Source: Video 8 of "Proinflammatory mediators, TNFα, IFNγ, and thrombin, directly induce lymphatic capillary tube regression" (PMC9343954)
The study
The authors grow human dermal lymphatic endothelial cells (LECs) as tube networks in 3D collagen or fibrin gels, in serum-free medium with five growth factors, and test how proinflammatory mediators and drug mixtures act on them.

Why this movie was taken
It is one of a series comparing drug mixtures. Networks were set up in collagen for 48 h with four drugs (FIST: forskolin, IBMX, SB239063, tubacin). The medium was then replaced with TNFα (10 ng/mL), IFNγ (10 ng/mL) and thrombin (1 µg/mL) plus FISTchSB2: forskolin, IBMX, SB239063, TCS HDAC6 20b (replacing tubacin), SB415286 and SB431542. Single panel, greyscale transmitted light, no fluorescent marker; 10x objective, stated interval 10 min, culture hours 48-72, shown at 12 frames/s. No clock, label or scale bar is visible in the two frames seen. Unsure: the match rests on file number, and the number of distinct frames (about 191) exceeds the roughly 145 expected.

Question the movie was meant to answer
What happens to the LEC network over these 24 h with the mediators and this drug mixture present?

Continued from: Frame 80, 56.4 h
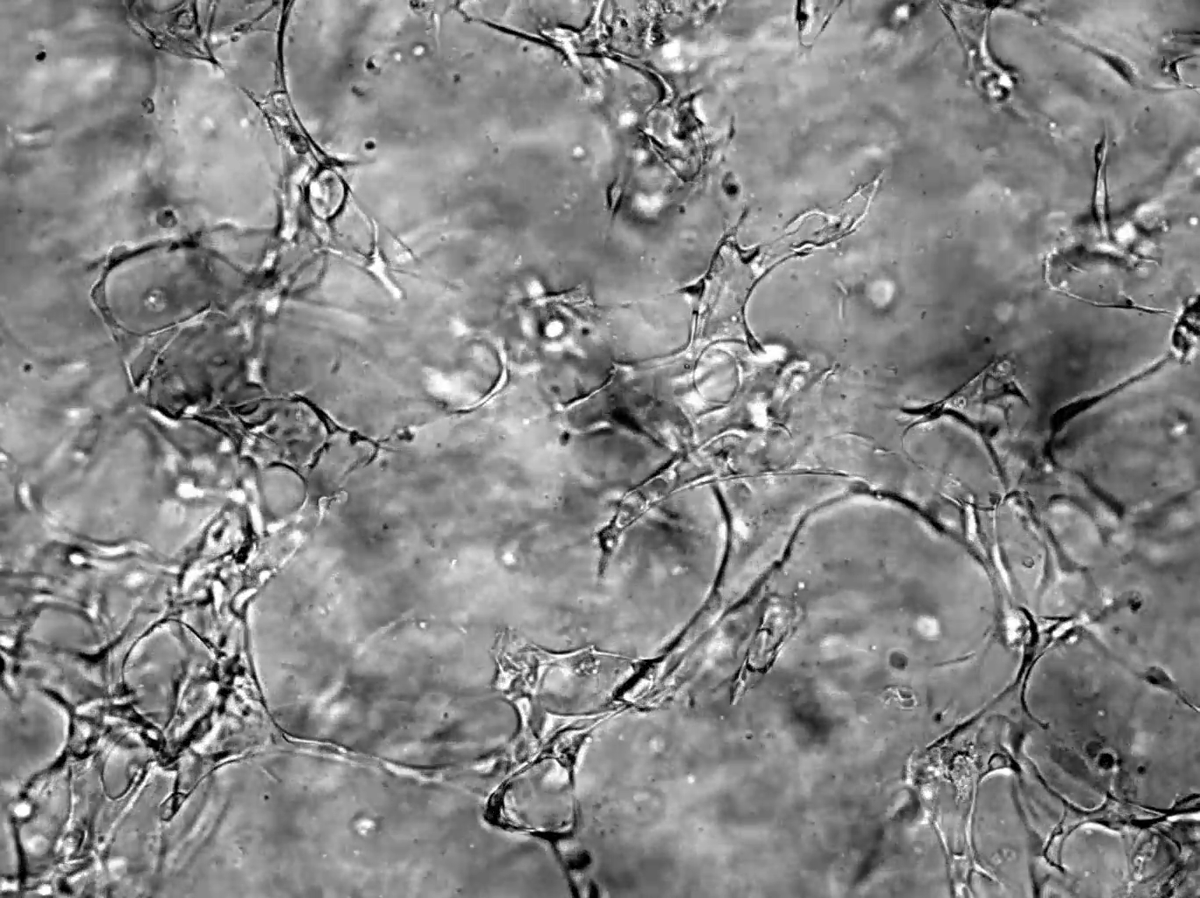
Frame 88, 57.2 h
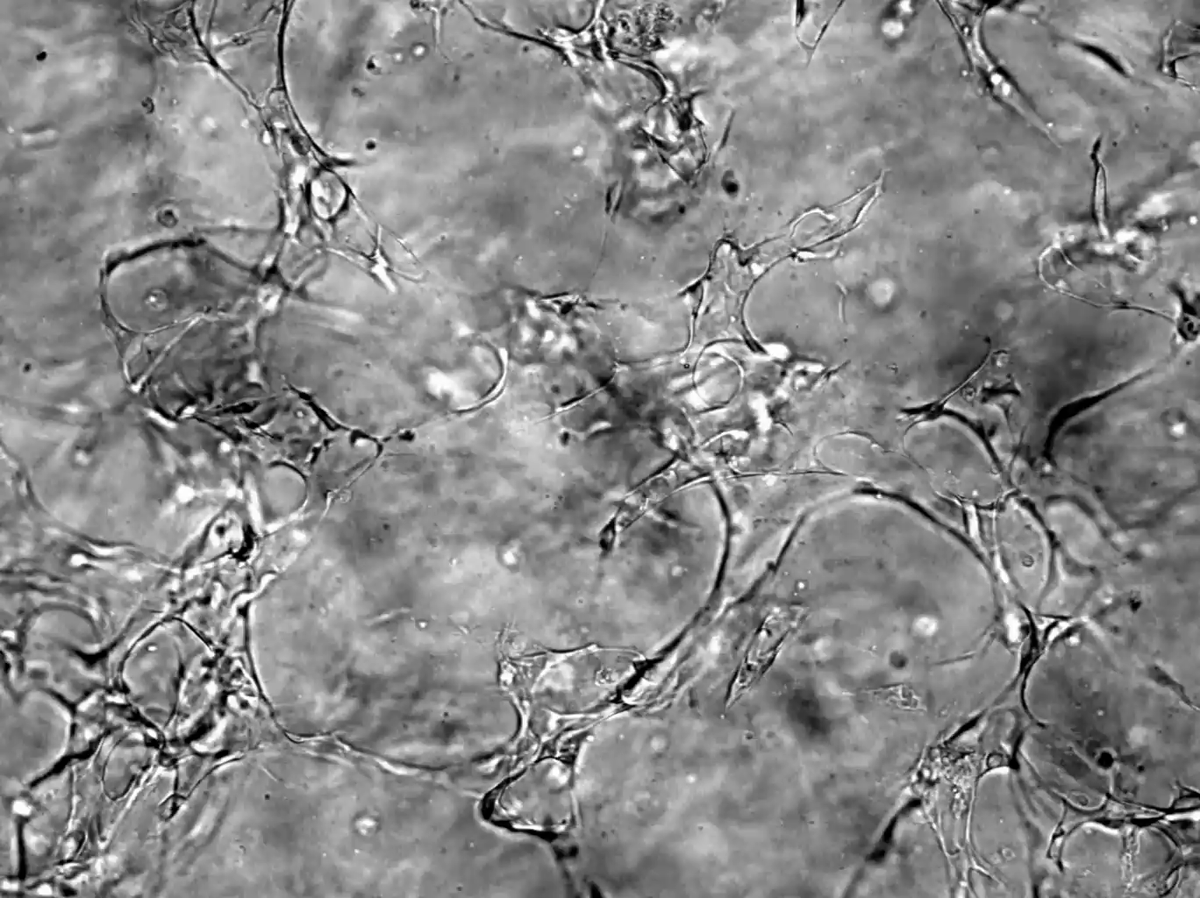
The cells are spreading and probing again while the network's framework holds. The compact cell at the upper central node gradually loses its bright, rounded centre and flattens into a ruffled patch, as expected if cortical actomyosin tension relaxes and adhesion to collagen increases. At upper right, the rounded cell end becomes slender and sends a long, pointed process into the gel, so its rounding was reversible rather than a sign of death. The isolated spindle cell beside the diagonal cord also lengthens, and a strand descending from the lower-right node becomes clearer, though focus may contribute.

Such polarised growth probably combines Rac-driven actin protrusion with microtubule support; low RhoA activity under raised cAMP could favour it, but neither is measured. The link to the cell at the right edge looks thinner, so local connections are still at risk. The large loops and lower-left bridge persist, supporting continued remodelling rather than delayed collapse about nine hours after the mediators were added.

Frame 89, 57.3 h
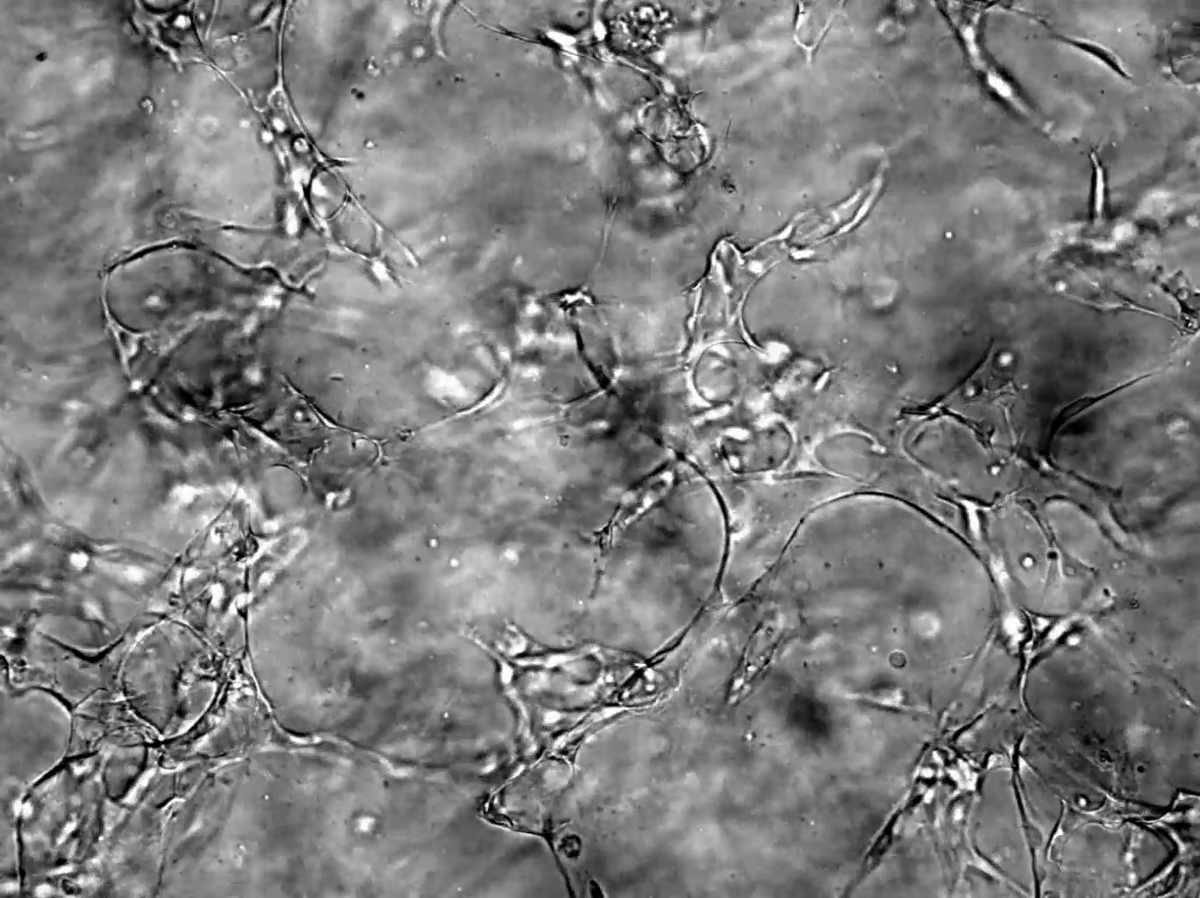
The network keeps its load-bearing framework, and most of what differs across this single step comes from focus returning to about the depth seen before 55.6 h. The flat, granular cell near the lower-right node is again a slender spindle and the node itself again looks bright and compact, as both did at that depth, so the cells need not have changed shape. The fine thread reaching the upper central node is also still present, so it had not been lost.

Against the view at that depth nearly two hours earlier, some cells have really rearranged. A dark strand now descends from the upper central node toward the left side of the central junction and blurs out partway. The pointed sheet near the lower central cord has a firmer rim around a rounded gap. Polarised protrusion followed by actomyosin tension along new contacts would produce both shapes.

The triangular loop below the lower central cord has lost its right border, which was present at both depths before, so connections still fail locally. The large arcs, the right-hand junction and the lower-left bridge all persist.

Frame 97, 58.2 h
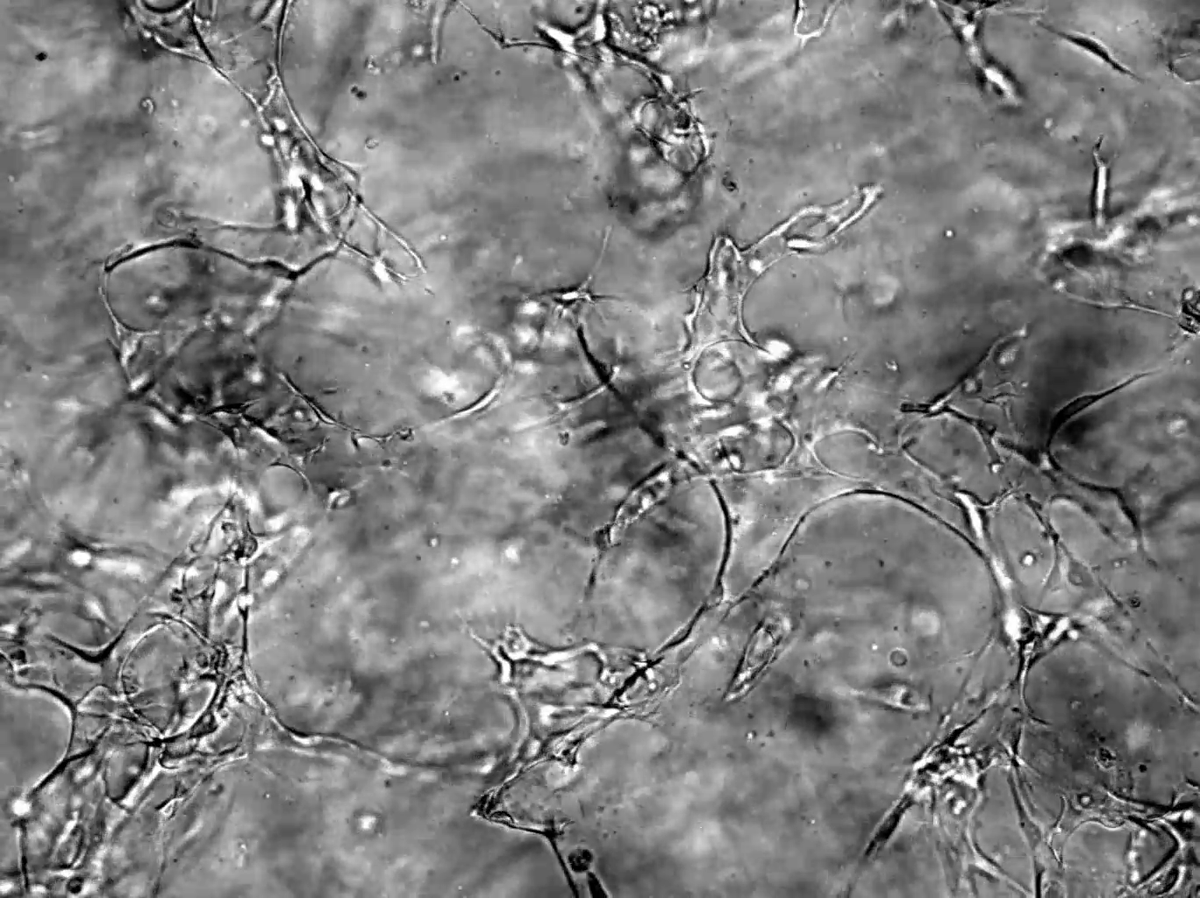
The cells are again extending and joining processes along the existing framework, while a few weakly held tips withdraw. Left of the central junction, the dark strand that had blurred out partway now runs continuously from the spiky node to the junction, supporting the earlier link, although focus may sharpen it. At upper left, the end of the arched cord turns up and appears to meet the neighbouring cluster, whose two separate tips converge into a narrow loop. Near the right-hand junction, one process lengthens and gains paired borders, and a strand from the lower-right node reaches further outward.

Losses are local. The long process at upper right shortens into a blunt end, so its earlier outgrowth did not find a lasting anchor, and the fine thread no longer clearly reaches the upper central node. Local balances of Rac-driven protrusion, adhesion and actomyosin tension probably decide which contacts last. The large arcs and lower-left bridge persist, so about ten hours in, turnover still looks balanced, without progressive collapse.

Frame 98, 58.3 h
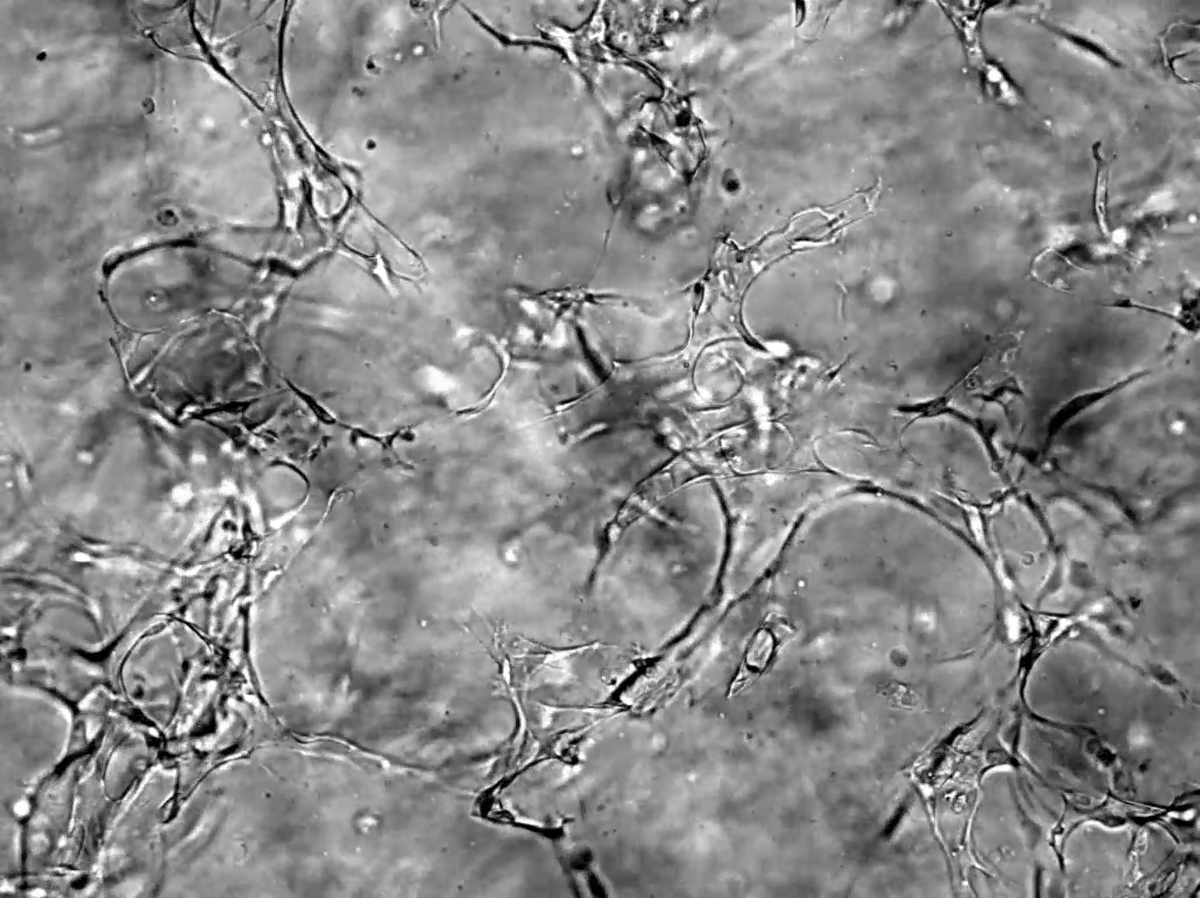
The network is essentially unchanged across this one step; focus has moved back to the depth seen up to 57.2 h, so the sudden differences are not cell movements. The dark strand from the spiky node seems to stop short of the central junction because its lower part now lies out of focus. The thin edges and open gaps of the sheet near the lower central cord were already there at this depth, as was a blurred form of the club-tipped process at the lower-left cluster.

Set against that depth about an hour earlier, the cells have made modest real changes. The fine beaded thread from the spiky node to the branch above the central junction has become a smooth, concave strand, as if a weak contact had been reinforced and now carries tension. The sheet's outer corner bears a longer spray of fine spikes, probably actin protrusions. The isolated spindle cell beside the diagonal cord is shorter, around a clearer oval body.

The right border of the triangular loop is missing at this depth too, so that loss was real. The large arcs and lower-left bridge persist.

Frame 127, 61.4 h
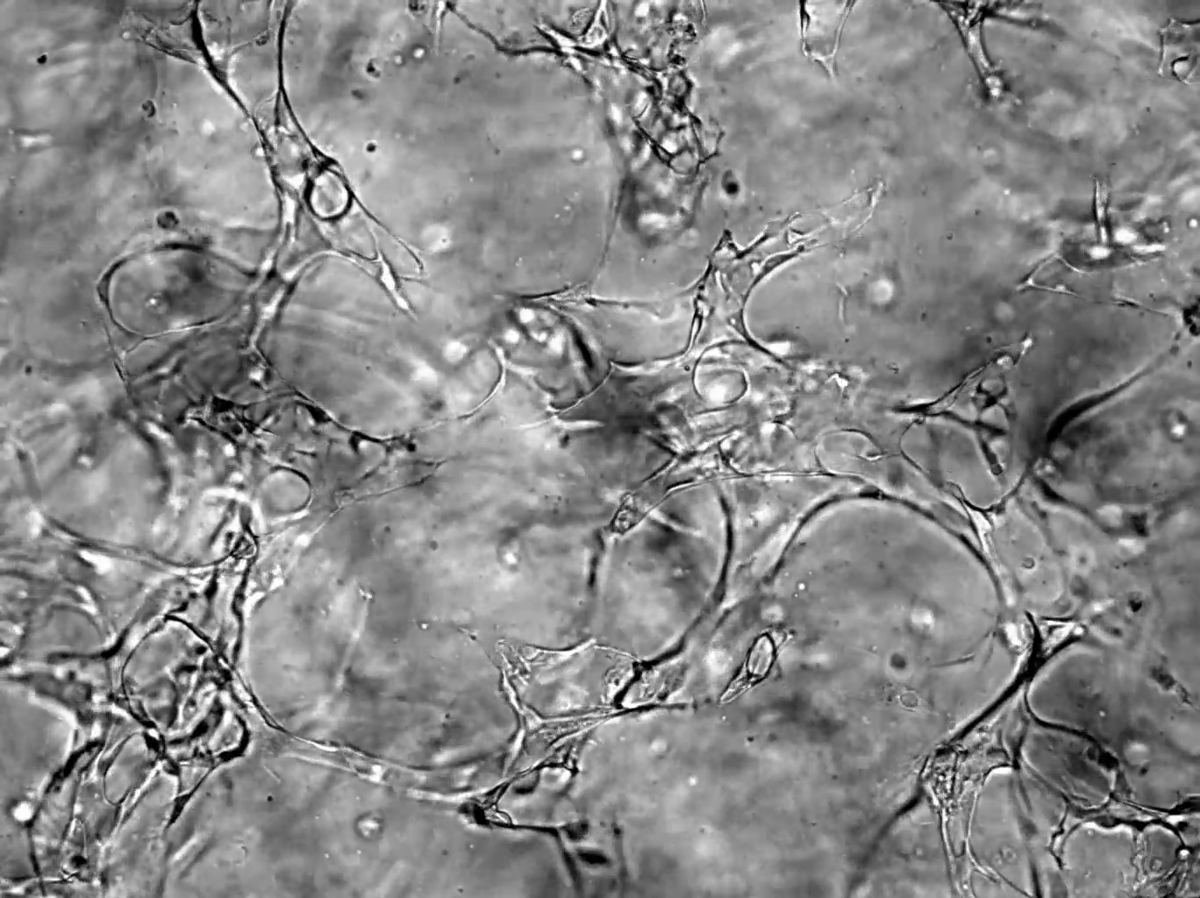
The cells are turning individual contacts into broader, load-bearing links, and this fits consolidation more than delayed collapse. The lower-left bridge gradually widens and its paired borders separate. Cells may be moving along it or a lumen opening inside, but transmitted light cannot tell these apart. Below the lower-right node, a strand straightens and darkens into a taut cord, as expected when actomyosin tension is carried through stable junctions. At the upper-left junction, a gap rounds into a smooth ring, while strands beside the lower-left cluster merge into a concave edge.

Protrusion continues: the club-tipped process grows a long, fine extension toward the neighbouring cord, plausibly by Rac-driven actin growth with microtubule support, though contact is not clear. The spiky sheet near the lower central cord draws into firmer edges.

Weaker links still fail. The outward strand from the lower-right node is lost, leaving a detached-looking remnant. Some late sharpening is probably focus, but the gradual changes preceded it.

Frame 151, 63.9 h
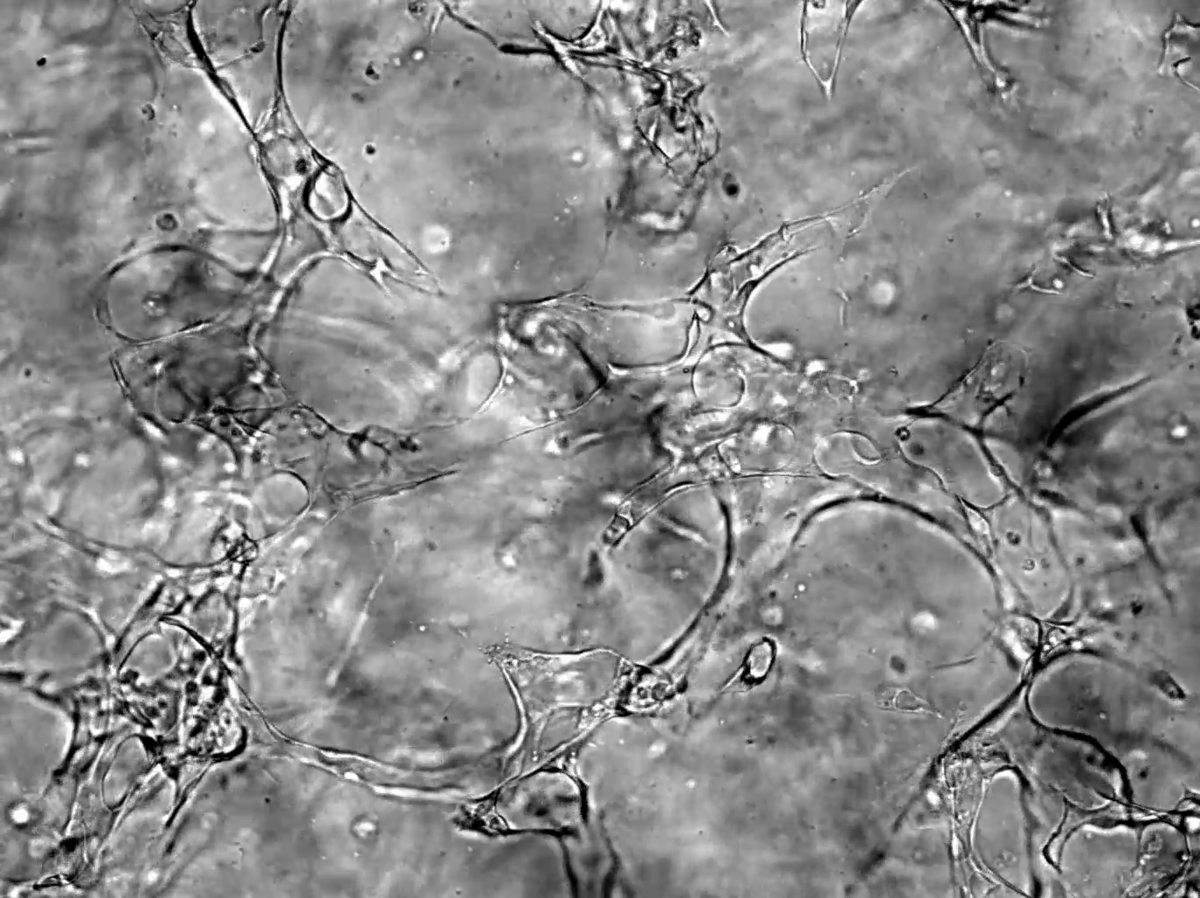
The network is contracting and extending in different places while its framework holds. Where the diagonal cord meets the sheet, cells lose their outward strand and gather into a compact, granular knot from about 62.7 h. Local actomyosin contraction could do this; blebbing or vacuolation is possible, but transmitted light cannot identify the granules. The dark process hanging from the branch below the central junction also shortens into a small body, and the isolated spindle cell beside the diagonal cord shortens around its oval centre.

Other cells extend. The branch above the central junction grows a longer, finer tip, as does the cord end at upper left. A fine thread leaves the central junction toward the left junction, whose own process lengthens toward it, though contact is unproven. The open triangle below the lower central cord regains its right border, so that earlier loss was not permanent.

The large arcs and lower-left bridge persist, so local retraction nearly 16 h in is still not spreading into collapse.

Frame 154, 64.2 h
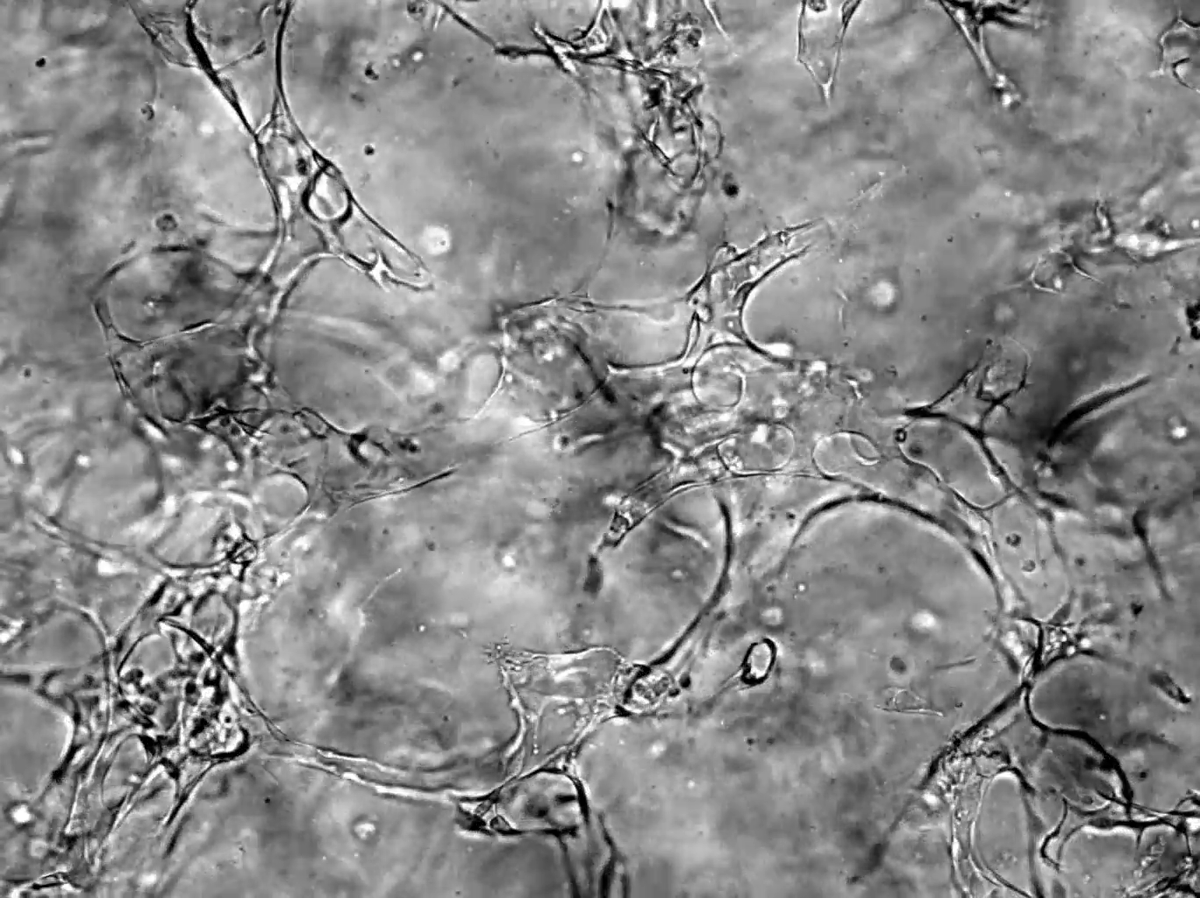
The network has barely remodelled over these roughly 20 minutes. A brief change of focal plane makes many cords appear to shift or dissolve, but the same loops, lower-left bridge and granular knot return with focus.

What remains is small adjustment at weakly held ends. The cord end at upper left loses its fine tip and becomes blunter. The long tip of the branch above the central junction is fainter, which could be slight withdrawal or a small remaining difference in focus. The left edge of the sheet near the lower central cord becomes wavy, as if tension across it has eased slightly. The dark body below the central junction again looks joined to its branch, so it was probably not fully detached.

Local actin turnover and shifting adhesion would suffice for these changes. About 16 h in, the load-bearing cords show no progressive contraction.

